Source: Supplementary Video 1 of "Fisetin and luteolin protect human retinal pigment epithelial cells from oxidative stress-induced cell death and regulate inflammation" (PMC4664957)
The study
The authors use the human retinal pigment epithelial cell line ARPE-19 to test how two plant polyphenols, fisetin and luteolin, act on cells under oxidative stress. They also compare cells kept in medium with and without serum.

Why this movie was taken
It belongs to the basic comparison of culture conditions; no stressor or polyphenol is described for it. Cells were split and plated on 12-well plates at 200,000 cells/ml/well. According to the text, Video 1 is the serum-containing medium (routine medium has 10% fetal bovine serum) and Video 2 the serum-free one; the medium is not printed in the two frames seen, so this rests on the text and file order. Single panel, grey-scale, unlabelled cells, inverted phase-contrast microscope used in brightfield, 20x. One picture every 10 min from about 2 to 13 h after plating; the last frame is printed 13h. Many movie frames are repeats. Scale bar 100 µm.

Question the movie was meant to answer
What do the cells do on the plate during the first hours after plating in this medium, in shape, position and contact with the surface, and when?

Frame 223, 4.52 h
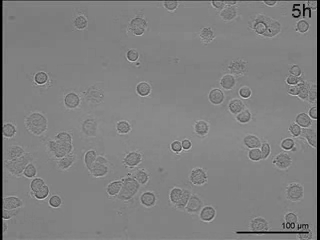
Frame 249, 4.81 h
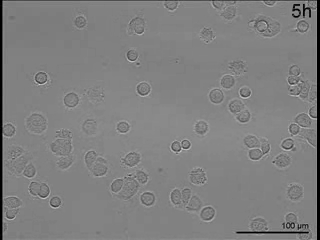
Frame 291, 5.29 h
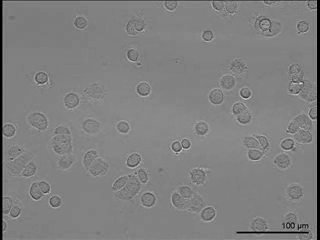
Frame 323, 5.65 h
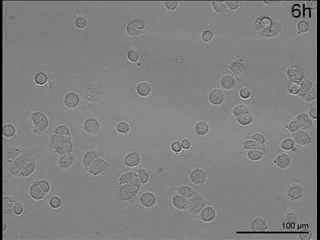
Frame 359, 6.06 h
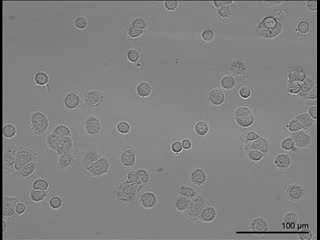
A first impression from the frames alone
Two separate cell pairs rotate persistently for hours without parting. Seen: the pair near the left group makes about one and a third turns in one direction (about 4.5-12.5 h), and the isolated top pair about one turn, mostly before 10 h. Both keep their contact throughout. Known: rotating mammalian pairs in culture have been linked to motility, strong cell-cell adhesion and confinement (PMC10259515). Here no micropattern or matrix confines the cells, and the partners are barely spread. Inference: weak or incomplete plate adhesion plus strong partner adhesion may turn migration into rotation, so the pair confines itself. The background does not predict this.

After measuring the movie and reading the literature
Two touching eye-cell pairs slowly spin
In the serum movie two of four followed pairs of freshly plated human retinal pigment cells stayed joined and circled each other for about one full turn or more, while none of six pairs in the serum-free movie did; such spinning of unconfined cell pairs is already known from another cell line.

Freshly plated ARPE-19 cells meet, stick and then have to spread. In the serum movie, two of the four pairs I followed did something more: the partners circled one another. The file holds only 65 different pictures, ten minutes apart, so I worked from those.

What went against the reading comes first. The mechanism cannot be tested here. The pairs were chosen by eye, and these two were pointed out because they turn. At the weakest tracker setting the turning falls to 327 and 213 degrees, and shuffled pictures can give large net angles. Tracking also fails on one serum-free pair, which I judged by eye.

In the left pair the border between the cells can be followed by eye almost throughout. Its axis turned 486 degrees anticlockwise between f205 and f971, with no backward step and none above 39 degrees, so partners were not swapped unnoticed. Eight of nine settings gave 456-486 degrees. Within the reader's interval it made 1.3 turns. The top pair turned 393 degrees, with some backward steps and unclear rounded stages. A further half turn is suggested by eye, but the score favours the shorter path, so I keep about one turn. Both pairs remain in place and little spread.

This is not flow or stage rotation: in the same field a compact pair keeps its angle, and a third pair makes a partial turn the other way. In the serum-free movie none of six pairs turned. For five of them the same tracker recovers turns that I inserted, so their lack of turning is informative.

The simplest explanation is motility combined with cell-cell cohesion, so that each cell moves along its partner and the pair rotates rather than travels. This is inferred. The first reader's idea that weak adhesion to the plate causes it fits poorly: the paper says serum-free cells attach and spread more slowly, yet their pairs do not turn. A serum effect is possible, but 2 of 4 against 0 of 6, one field each, does not establish it.

The passages read do not mention rotation, and Figure 1 is stills. The supplementary figures were unavailable.

Unconfined rotation is not unexpected. MDA-MB-231 doublets in culture dishes rotate almost invariably at comparable periods, and self-propulsion plus adhesion reproduces it (PMC8491951). T84 colonies rotate without confinement (PMC9943890). What is left is a new cell type at an early, barely spread stage. Next: count pairs in many fields with and without serum, then block cadherins or motility.

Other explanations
Flow, stage rotation or drift (under 2%): pair D -6 deg in the same field, C the other way, drift a small translation.
Unwrapping error on back-and-forth motion (A under 3%; about 10% for at least one turn of B): A has no backward step in 8 of 9 settings; B has rounded stages with unclear border.
Daughter cells settling after division (under 5%): A's two cells are visible before f205, and B is already two cells at f11.
Weak plate adhesion as cause (about 15%): pairs little spread, but serum-free pairs do not turn.
Serum-driven motility as the switch (about 40%, untested): 2/4 against 0/6, one-sided Fisher p = 0.13 by hand (0.17 without v2); one field per medium, and medium is assigned by text and file order.

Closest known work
PMC8491951 (opened in passages), nearest: MDA-MB-231 doublets in a culture dish rotate almost invariably; 57 pairs kept together; mean period 305 +/- 371 min (SD); reversals common. Same: pair on two-dimensional substrate, contact kept, many hours. A's mean period, about 390 min, lies within that spread. Differs: cancer line; here ARPE-19, 2-13 h after plating, little spread, only 2 of 4 pairs.
PMC9943890 (opened in passages): freely expanding T84 colonies rotate persistently without confinement, either direction; multicellular clusters.
PMC10259515 (opened in passages): zebrafish hair-cell pairs invert by up to 180 deg; reviews in vitro pair rotation, attributed to motility, adhesion and confinement.
PMC4686989 (abstract only): model of coherent rotation under confinement.
No RPE or ARPE-19 pair-rotation paper came up; the search covers only titles and abstracts of open papers.
Left as new: the cell type and the early, barely spread stage.

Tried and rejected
Texture-based polar registration: recovers synthetic turns exactly but gives less real turning than the axis, probably because the fixed halo holds the match; kept only for direction. First tracker with a loose mask mistracked. Shuffled-picture null has wide tails. My earlier reading that B makes 1.6 turns and the reader undercounted: withdrawn, scored worse than the automatic path. My earlier statement that these pairs are slower than the published ones: withdrawn, within the published spread. Handedness: A and B anticlockwise, C clockwise, too few. Islands E and T show cells shifting round one another but were not measured.

